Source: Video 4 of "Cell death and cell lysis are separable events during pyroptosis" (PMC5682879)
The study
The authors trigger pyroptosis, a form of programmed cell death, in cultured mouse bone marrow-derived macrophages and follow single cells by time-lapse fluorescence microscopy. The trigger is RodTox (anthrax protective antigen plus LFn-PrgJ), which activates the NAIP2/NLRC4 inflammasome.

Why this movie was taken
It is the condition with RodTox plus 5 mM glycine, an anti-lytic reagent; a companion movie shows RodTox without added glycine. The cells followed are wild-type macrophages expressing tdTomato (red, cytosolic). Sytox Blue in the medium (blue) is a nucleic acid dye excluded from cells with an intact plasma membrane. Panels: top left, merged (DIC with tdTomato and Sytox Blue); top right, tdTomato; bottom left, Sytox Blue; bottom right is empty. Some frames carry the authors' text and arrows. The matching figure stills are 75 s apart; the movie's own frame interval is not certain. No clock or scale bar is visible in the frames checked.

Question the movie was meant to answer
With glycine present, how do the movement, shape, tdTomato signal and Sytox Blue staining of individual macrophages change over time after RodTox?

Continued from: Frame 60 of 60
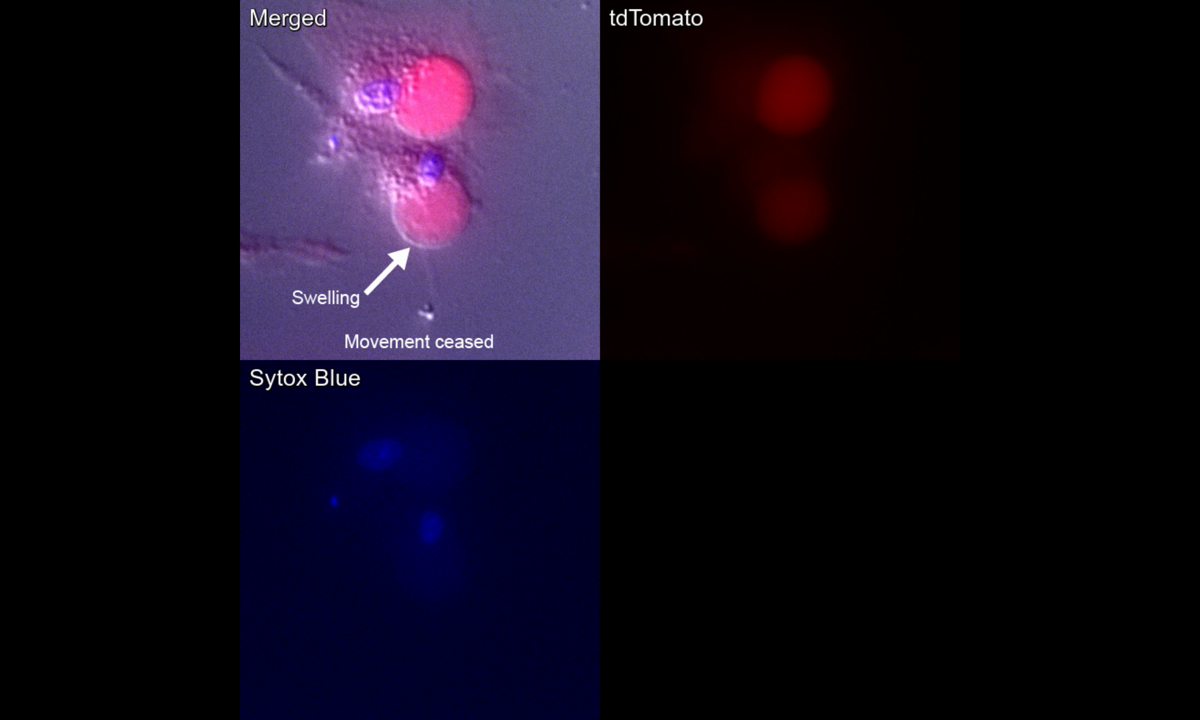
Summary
RodTox is known to activate NAIP2/NLRC4 and caspase-1, which frees gasdermin D to form plasma-membrane pores; glycine, in other work, spares the pores but prevents NINJ1 clustering and rupture (PMC9754625). This movie shows the cellular consequences, not those molecules. Times are frame numbers; at the stills' 75 s spacing, which is unconfirmed, frame 20 would be about 24 min into the movie.

Through frame 17 both macrophages move, ruffle and reshape, retaining tdTomato and excluding Sytox Blue. At frames 20 to 21 the lower cell stops ruffling as its nucleus admits dye, and a smooth bleb emerges by frame 24. The upper cell admits dye at frames 29 to 30, and its bleb, visible at 31, overtakes the lower one by about frame 37. Water probably enters because trapped proteins draw it in while pores pass ions. Fluid cytosol fills the blebs, leaving nuclei and granular contents behind. Growth slows steadily but never quite stops, probably as membrane tension rises. By frame 60 both cells remain swollen and immobile; the lower one has lost much of its tdTomato, at an accelerating rate.

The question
With glycine, the macrophages move and ruffle, then stop at about the time Sytox Blue enters (frames 20 to 21 in the lower cell, 29 to 30 in the upper). Each forms one large bleb within a few frames, and it persists to frame 60. Nuclear Sytox Blue rises steeply for about five frames, then creeps to a plateau. tdTomato concentrates in the blebs and fades without abrupt loss: by frame 60 the upper bleb keeps about two thirds of its peak brightness and the lower one about two fifths.

The movie answers the descriptive question clearly for two cells. In the paper's matching single-cell movie, apparently the one without added glycine, a macrophage also stops moving as dye enters, but loses over 90% of its tdTomato within about seven frames while a bright neighbour keeps its signal. That contrast supports glycine delaying lysis, although it rests on single cells, and later lysis here remains possible.

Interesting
1. The blebs hold fluid cytosol but few granules, and the nucleus stays in the body. A cytoskeletal mesh may retain organelles while membrane lifts away. Ballooning of glycine-treated macrophages (PMC9754625) and organelle retention in pyroptotic corpses (PMC10611922) are known elsewhere. The separation here is clear, the mechanism a guess. Label actin, mitochondria and plasma membrane, then depolymerise actin before RodTox.

2. The lower bleb loses tdTomato much faster than the upper from about frame 47 on, and ever faster, while staying round and swelling no more. This probably reflects protein leakage through gasdermin pores or a small lesion. I am confident of unequal loss, less so of its route. Compare fluorescent proteins and dextrans of different sizes, with NINJ1-deficient cells and a bleaching control.

3. Neighbours become permeable about nine frames apart, and a third cell's process keeps moving until about frame 52, then freezes. Inflammasome thresholds or toxin uptake may differ. The delay is clear, its cause unknown, and the third cell's nucleus is out of view, so its arrest cannot be called pyroptosis. Track many cells with an ASC or caspase-1 reporter and labelled toxin, testing whether timing follows uptake or proximity to a dying cell.

